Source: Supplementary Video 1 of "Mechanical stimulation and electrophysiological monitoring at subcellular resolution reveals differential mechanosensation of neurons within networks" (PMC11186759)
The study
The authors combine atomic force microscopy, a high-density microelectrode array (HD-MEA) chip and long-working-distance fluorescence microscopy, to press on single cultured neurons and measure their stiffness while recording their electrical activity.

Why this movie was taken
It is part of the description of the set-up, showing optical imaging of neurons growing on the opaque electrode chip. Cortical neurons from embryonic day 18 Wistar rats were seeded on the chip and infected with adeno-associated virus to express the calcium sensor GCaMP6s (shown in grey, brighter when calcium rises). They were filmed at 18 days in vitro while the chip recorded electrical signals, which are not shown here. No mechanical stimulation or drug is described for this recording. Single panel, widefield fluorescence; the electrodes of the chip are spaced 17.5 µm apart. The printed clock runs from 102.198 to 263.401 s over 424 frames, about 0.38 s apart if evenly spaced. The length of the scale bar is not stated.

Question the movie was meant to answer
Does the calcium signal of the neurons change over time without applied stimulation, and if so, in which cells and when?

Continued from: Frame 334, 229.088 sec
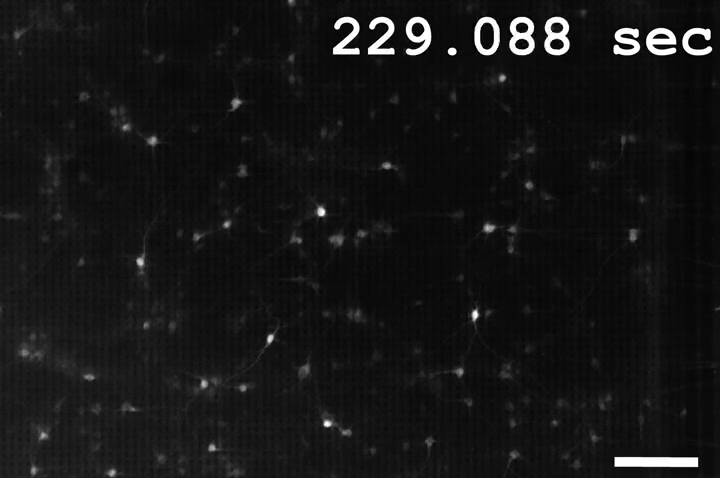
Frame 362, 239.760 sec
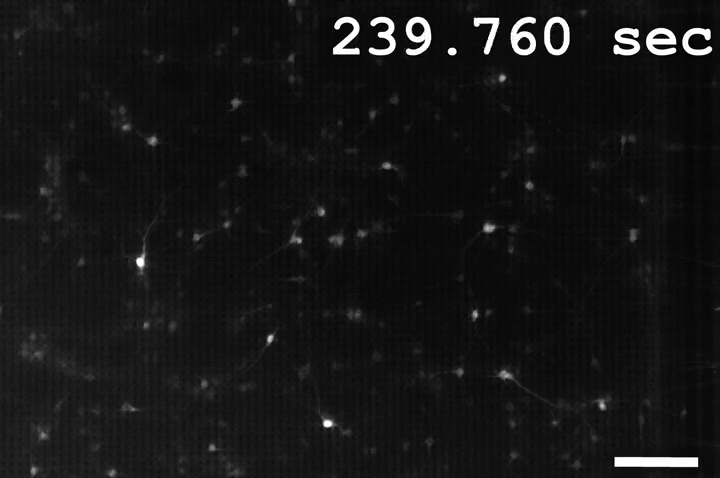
The network goes without another broad burst for these 10.7 s, but the recurrent group still fires in smaller volleys. Near 229.9 s the pair, the neuron left of bottom centre and upper-left cells rise; near 231.8 s the pair's brighter cell does so again with the left-side neuron, which climbs steeply. A larger event comes at 236.0 to 236.3 s, when about twenty neurons brighten, including the pair with its neurites, the far-edge neuron, the large central neuron, the neuron left of bottom centre and an upper-left cell. The broad burst has therefore not exhausted the group, which recovers within seconds.

The bottom-centre neuron surges at 231.4 s and steps up again at 235.2 s, so it keeps firing in repeats. The bright neuron below the pair and the late-recruited lower-left one decline over seconds, as expected when calcium is cleared.

The neuron above the central group fades from about 230.3 s while the one beside the large central neuron fires at 232.9 and 236.7 s, filling its long processes. Their opposite courses argue against tight coupling.

A neuron near the scale bar comes on at 233.3 s. At 238.2 s a previously dim neuron lights its soma and a long process extending toward it. Contact is possible, but the order gives no evidence that this process drove its neighbour's first rise.

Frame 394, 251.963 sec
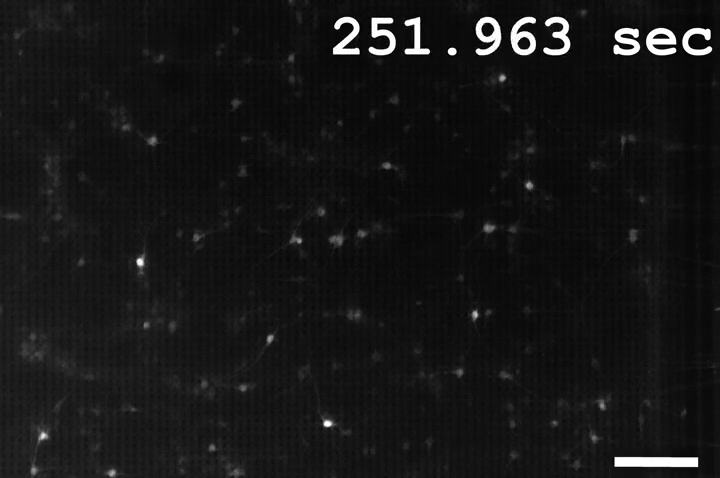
The network produces two partial group events, near 242.1 and 245.9 s, then most active cells quieten until the very end. The bright neuron below the centre-right pair surges first, at 240.5 s, filling several neurites, then declines over about 10 s. At 242.0 to 242.4 s about twenty neurons rise together: the pair, the far-edge neuron, the large central neuron with its dendrites, the neurons beside and above it, and several upper-left cells. The neuron above the pair fires with them and fades slowly, as it did after 218.8 s, which suggests slow clearance characteristic of that cell. All three central neighbours take part here, so they can share drive although they usually fire apart.

By 245.9 s the pair, the neuron left of bottom centre, an upper-left cell and, less strongly, the far-edge neuron brighten again; the large central neuron, still decaying, stays out.

The neuron with the long process toward the scale bar clears its calcium. A lower-left neuron fires at 249.7 s and lights its process, while the left-side neuron's process fades as calcium is cleared. In the last frame both centre-right partners begin to rise, with a slight increase in the neuron left of bottom centre, so a new event may be starting.

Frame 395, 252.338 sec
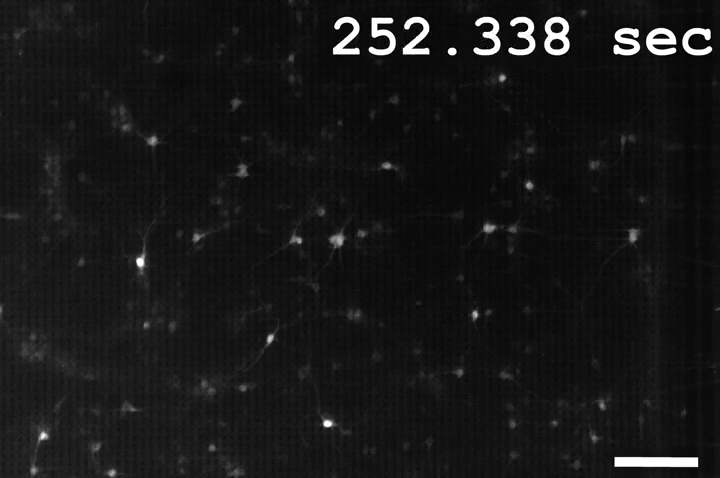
Neurons across the culture fire together again, ending the quieting. Within 0.375 s the large central neuron raises calcium in its soma and fills several dendrites, while the centre-right pair, already rising one frame before, the far-edge neuron and the neuron left of bottom centre light up with their neurites. Upper-left neurons and a few dim lower-left cells also rise; about two dozen neurons respond, similar to the first burst. The left-side neuron's process, which had just faded, relights, so that cell was still excitable.

The large central neuron, pair, far-edge neuron and neuron left of bottom centre also rose together near 151 s, strengthening the case for a recurrently recruited group, probably driven by shared excitatory input. The pair's head start repeats what it did at 181.8 s, so it or its unlabelled partners may be among the first cells to fire. The large neuron joins promptly about 10 s after its last discharge at 242 s, perhaps having recovered from it.

Of its two close neighbours, the one beside it starts to brighten and the one above does not, so local coupling is not fixed. The bright neuron below the pair, most upper-right cells and, apart from a small rise, the bottom-centre one barely change, so recruitment remains selective.

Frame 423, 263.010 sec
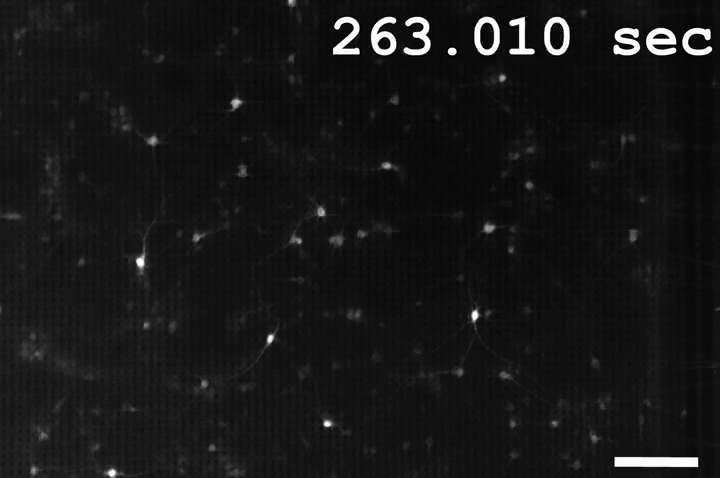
The burst spreads for one more frame, and the recurrent group then keeps firing in smaller volleys. At 252.7 s a neuron below and left of centre and an upper-central one light up, and the neuron beside the large central one reaches its peak. The pair and far-edge neuron then dim within 2 to 3 s, whereas the large central neuron takes over 7 s to lose half its signal, its usual slow recovery.

Near 255.2 s the pair and the neuron left of bottom centre rise again as a bottom-edge neuron, an upper-left one and the neuron with the long process toward the scale bar switch on. The cell near that process's end was already active at 253.5 s, again giving no sign that the process drives it. A further volley follows at 258.4 s, and one near 261.4 s involves some fifteen neurons: the pair, the far-edge neuron, the neuron left of bottom centre, several upper-left cells and the left-side neuron, whose process relights. The neuron above the central group fires just before it, at 261.1 s, as the one beside the large cell declines.

The bright neuron below the pair surges at 256.1 s, filling several neurites, and steps up again at 259.6 s. Without applied stimulation, then, this network repeats selective shared volleys every few seconds and overlays them with separate firing by other cells.

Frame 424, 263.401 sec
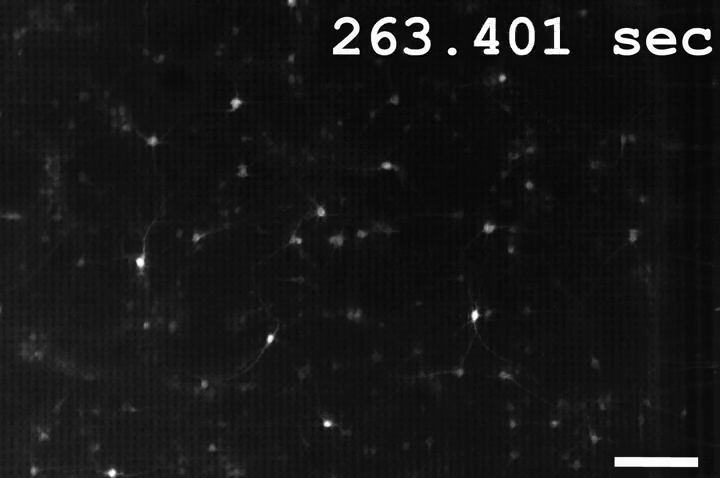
The neurons hold or slowly lose calcium over this last 0.39 s, with no new cell firing and no shared event beginning. The left-side neuron and its process, the bright neuron below the centre-right pair with its neurites, and the bottom-centre and bottom-edge neurons look almost as they were, while the pair's brighter cell and the neuron above the central group dip slightly. Continued spiking is not needed to explain this: the volley near 261.4 s is only 2 s old, and these cells take from about 3 to 10 s to lose half their signal.

The stillness is informative by contrast: the bursts at 104.1, 226.4 and 252.3 s each raised some twenty or more cells within a similar interval, so a comparable burst starting here should have been visible. The recording therefore ends between volleys, with calcium still high in cells that fired in the last few seconds, some in the shared event and some separately. Whether unlabelled cells are firing, or labelled ones are firing only single spikes, cannot be judged from calcium alone.

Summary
Cortical neurons, connected on the chip, generate activity without applied stimulation. Spikes and synaptic input probably admit calcium, which GCaMP6s reports; pumps and exchangers then clear it over seconds. From near rest at 102.198 s, a few neurons rose together by 103.729 s, and by 104.104 s some twenty others across the culture had joined. A core group then fired together about thirty times, usually 3 to 6 s apart (median about 4 s), with a 14.5 s silence from 113.6 to 128.1 s and pauses of about 9 s before 159.4 and 181.8 s. Most volleys raised about 8 to 22 labelled cells. Three were broader: 104.1 and 252.3 s (about 30 each) and 226.4 s (more than 50). Many scattered cells joined within one frame interval, which fits fast recurrent excitation along long axons.

Calcium rose abruptly, within one to three frames, and fell smoothly. Cells that looked steadily bright, such as the bottom-centre neuron, were mostly refilled by repeated discharges or cleared calcium slowly. The film ends between volleys at 263.401 s.

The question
Yes. The calcium signal changes repeatedly without applied stimulation, and the movie shows this clearly. The core is the centre-right pair, the far-edge neuron, the neuron left of bottom centre, a few upper-left cells and one left of the central group; the pair joined practically every volley and the others most of them (for example 106.4, 133.1, 150.8, 172.8, 198.4, 209.4, 242.1 and 261.4 s). The large central neuron fired only with the group, but in fewer than half of its volleys. The neuron beside it, the bottom-centre neuron and one near the scale bar kept largely separate time; the left-side, lower-left and above-central neurons and the one below the pair did both. Many upper-right cells barely changed. How many spikes occur, and whether synapses cause the coordination, cannot be told without the electrical recordings; order is resolved only to about 0.38 s.

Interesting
First, the core fires together far more often than chance: six or seven of seven members rose within about a frame of each other in 25 events, against fewer than one expected when their traces are shifted in time. Its partners change: the large central neuron joined at 181.8 and 252.3 s but hardly at 209.4 or 226 s. This could mean a shared input circuit gated by recent activity or inhibition. Recurrence is certain, the cause uncertain. Pairing calcium with HD-MEA spike sorting, then blocking AMPA/NMDA or GABA-A receptors, would test it.

Second, the pair may be near where volleys start. It was among the first core cells to rise in every volley and a frame ahead of most others in several (106.0, 113.2, 140.3, 181.5, 213.1 and 252.0 s), and the broadest bursts began in the core one frame before spreading. Other cortical cultures contain leader neurons that regularly fire first in network bursts (PMC3704672). Confidence is moderate for the order and low for causation, because unlabelled cells could fire earlier and a strong signal is detected sooner. Spike timing, and stimulating or silencing the pair, would tell.

Third, each neuron has its own recovery time, from about 2 to 3 s to lose half its signal in the scale-bar cell and the pair, to about 7 s in the large central neuron and 9 s in the one below the pair, repeated after successive discharges. Different calcium clearance, or different amounts of sensor buffering calcium, could explain it; bright display levels may add to it in the brightest cells. Dosing sensor expression, or patch recording during imaging, would separate these.

